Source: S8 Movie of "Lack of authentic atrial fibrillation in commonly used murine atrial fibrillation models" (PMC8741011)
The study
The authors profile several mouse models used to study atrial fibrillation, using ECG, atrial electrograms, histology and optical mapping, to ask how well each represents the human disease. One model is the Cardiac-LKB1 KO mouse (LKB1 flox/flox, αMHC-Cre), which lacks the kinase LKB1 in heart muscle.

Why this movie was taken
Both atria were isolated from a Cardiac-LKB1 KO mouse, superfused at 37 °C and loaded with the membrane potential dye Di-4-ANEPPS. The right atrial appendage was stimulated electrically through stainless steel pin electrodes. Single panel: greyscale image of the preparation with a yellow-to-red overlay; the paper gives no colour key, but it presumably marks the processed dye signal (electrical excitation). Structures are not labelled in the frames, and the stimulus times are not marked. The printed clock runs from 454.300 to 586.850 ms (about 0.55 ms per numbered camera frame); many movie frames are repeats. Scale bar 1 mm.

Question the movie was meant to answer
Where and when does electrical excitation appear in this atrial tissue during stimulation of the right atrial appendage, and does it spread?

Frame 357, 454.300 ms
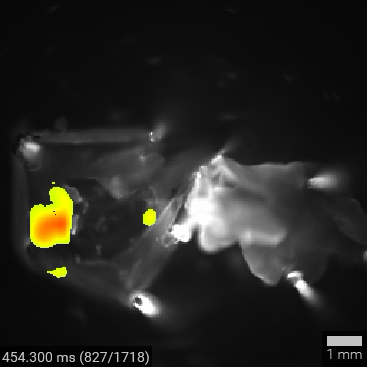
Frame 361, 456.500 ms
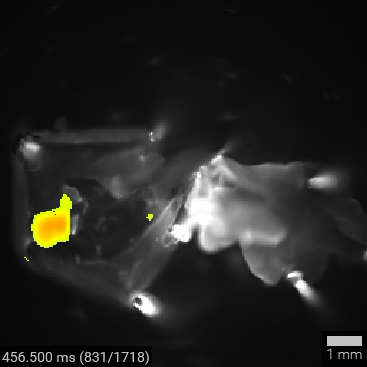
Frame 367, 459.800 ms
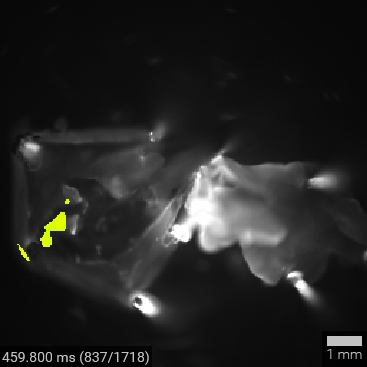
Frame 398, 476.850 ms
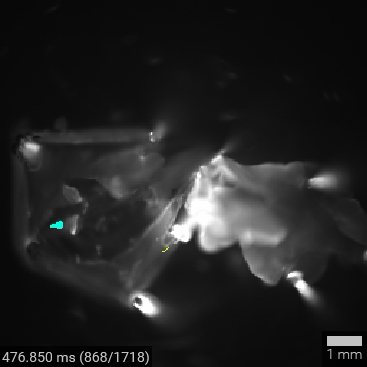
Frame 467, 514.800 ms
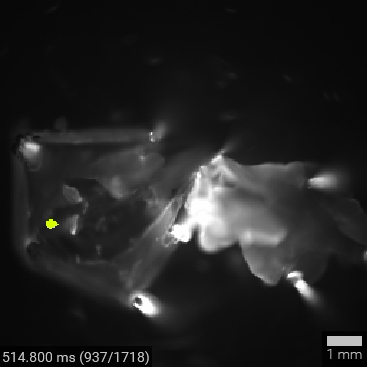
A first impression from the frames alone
Two parts of one atrium keep separate rhythms, and the inner one may be partly pulled toward the paced rate. Seen: in the shown stretch the inner band fires near 538-546 ms and the outer site crests near 576 ms, with no visible front joining them. From the notes' longer timing: the outer site repeats every 125 ms and the band every 129 ms, so their lag drifts 37, 34, 30 ms. The band runs at about 137 ms in the unpaced S7 recording. Inference: complete dissociation predicts that pacing would not change the band's rate. A shift from 137 to 129 ms, toward 125 ms, would fit weak electrotonic or mechanical pulling of a pacemaker short of capture (modulated parasystole), though spontaneous rate drift or temperature could do the same. A lengthening delay from outer beat to next band beat (about 91, then 96 ms) also leaves room for a very slow Wenckebach-like link.

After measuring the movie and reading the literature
Two unsynchronised rhythms in one mutant atrium
For three beats in one stimulated atrial preparation from a mouse lacking LKB1 in heart muscle, the area near the electrodes repeated every 125 ms while the natural pacemaker region repeated every 129 ms, and the movie cannot show whether one pulls on the other.

Independence, pulling and the nature of the outer signal all need data this movie lacks: tens of beats, marked stimuli, raw fluorescence or a motion blocker. What follows concerns one preparation and three cycles.

In this LKB1-deficient atrium, the area beside the electrodes crests every 125 ms (124.8, 125.2), which is 8 Hz, while the band leading to the sinoatrial node fires every 128-129 ms (128.3, 129.3). The gap shrinks 37.0, 33.6, 29.5 ms, in 3 of 3 cycles. Hundreds of pixels agree, and threshold does not matter. Tissue between the sites never lights. The first reader's timings hold.

The simplest biology is a sinus node beating by its own automaticity, not locked to the area beside the electrodes (about 70%). In S7, without stimulation, the outer area is silent and the node fires every 137 ms. A patch beside the node peaks about 4 ms before it in 6 of 6 beats across both movies. However, first light comes from the lower band in 3 of 3 paced beats and at the node in 3 of 3 unpaced beats, and the patch is at least 2.7 times stronger under pacing. A changed start site or spread is therefore not excluded.

Pulling is not supported, nor is it ruled out. It rests on one difference between two recordings. Unpaced foci in whole knockout hearts vary by tens of milliseconds, but S7 itself is steady. A small outer-clock deflection appears at the inner site, which the first reader missed; it falls at phase 0.24-0.30, where stimuli to cardiac oscillators do little or lengthen the cycle. Prompt influence should not speed the node; delayed influence might. The Wenckebach idea rests on two delays that any two unequal clocks produce.

The outer signal may or may not be excitation. It spreads in a repeatable order over about 10 ms. Against that, a negative patch sits at the upper pin just before it, the tissue is dim, the deflection nearly 3 mm away is not delayed, and the mapping Methods name no uncoupler.

The paper already reports sinus-limited excitation and no spread during appendage stimulation in 6 of 6 preparations. Figures 4 and 5 and S1 Fig plot no paced record. It does not describe the two periods, and its 'non-excitable' sits awkwardly with the movie only if the outer signal is electrical. Independent atrial rhythms are known. What is left as new is a short measurement.

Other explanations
1. Electrotonic or mechanical pulling (modulated parasystole), about 12%. For: the SAN interval under pacing lies between 137 and 125 ms; S7 is steady; an outer-clock deflection appears at the inner site, 3 of 3; band amplitude and onset order differ from S7. Against: two intervals, wrong phase for prompt speeding, unmatched recordings.

2. Shift of the leading site or altered spread within the SAN area under pacing, without pulling, about 15%. For: first-lit order, 3 of 3 S8 against 0 of 3 S7. Against: peak order is the same in 6 of 6 beats; the colour threshold hides weak S7 signal; processing of the two movies may differ.

3. Very slow Wenckebach-type link, about 3%. For: 91 then 96 ms. Against: any two unequal clocks give this; no dropped beat; nothing lights in the gap.

4. The outer signal and the inner outer-clock deflection are mainly movement or stimulus artefact, about 50% for the signal itself; compatible with an independent SAN. For: a negative patch at the upper pin peaks at 319.6, 444.4, 569.8 ms, just before the core; dim core tissue, grey 43 against 128 for LA; no inner delay relative to the outer site; no uncoupler in the mapping Methods. Against: onset spreads in a repeatable order over about 10 ms, 3 of 3.

5. Clock, threshold or filter artefact creating two periods, under 5%: one clock, threshold-independent.

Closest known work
Nearest: PMC8741011 (opened), the source. Same movie and SAN-limited excitation that does not spread with or without pacing. New here: only the measured two periods, their drift and the outer-clock deflection.

PMC7252805 (opened): atrial dissociation after heart transplantation. Same: two independent atrial rhythms. Differs: human, surgical isolation, no pulling test.

PMC12900431 (opened): phase-response curves of human stem-cell heart spheroids and modulated parasystole. Same: the proposed mechanism. Differs: not SAN; early stimuli do little or lengthen the cycle.

PMC3836769 (opened): atrial NCX1 knockout; SAN silent but pacing excites the atria, nearly the opposite defect.

PMC9089788 (opened): atrial AMPK knockout, conduction delay; cites reduced Scn5a after LKB1 deletion. No SAN isolation in the passages read.

PMC7770336 (abstract opening only): pacemaker site shifts with heart rate; relevant to rival 2, untested here.

Searches in checks showed no paced LKB1 atrium dissociated from its SAN among the results returned.

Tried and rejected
- 'Same origin with and without pacing' as firm proof: withdrawn. Peak order agrees in 6 of 6 beats, but first-lit order and half-rise lead do not.
- Sampling as the cause of that difference: S8 thinned to 1.1 ms keeps its half-rise leads (4.1, 4.0, 3.9 ms).
- Common-mode noise linking the two sites: core and inner wiggles between events correlate at -0.34, -0.34 and 0.04.
- The inner late deflection as merely the second SAN-linked wave of S7: that wave is separately present in S8 (lags 13.7, 9.3, 12.6 ms, against 19.8, 12.2, 15.4 ms in S7). Weak deflections jitter by about 4 ms in S7, so the inner timing is rough.
- Repeated frames: no identical neighbours; the printed clock agrees at all sampled frames.
- Phase-response test inside the movie: impossible with two intervals per site.

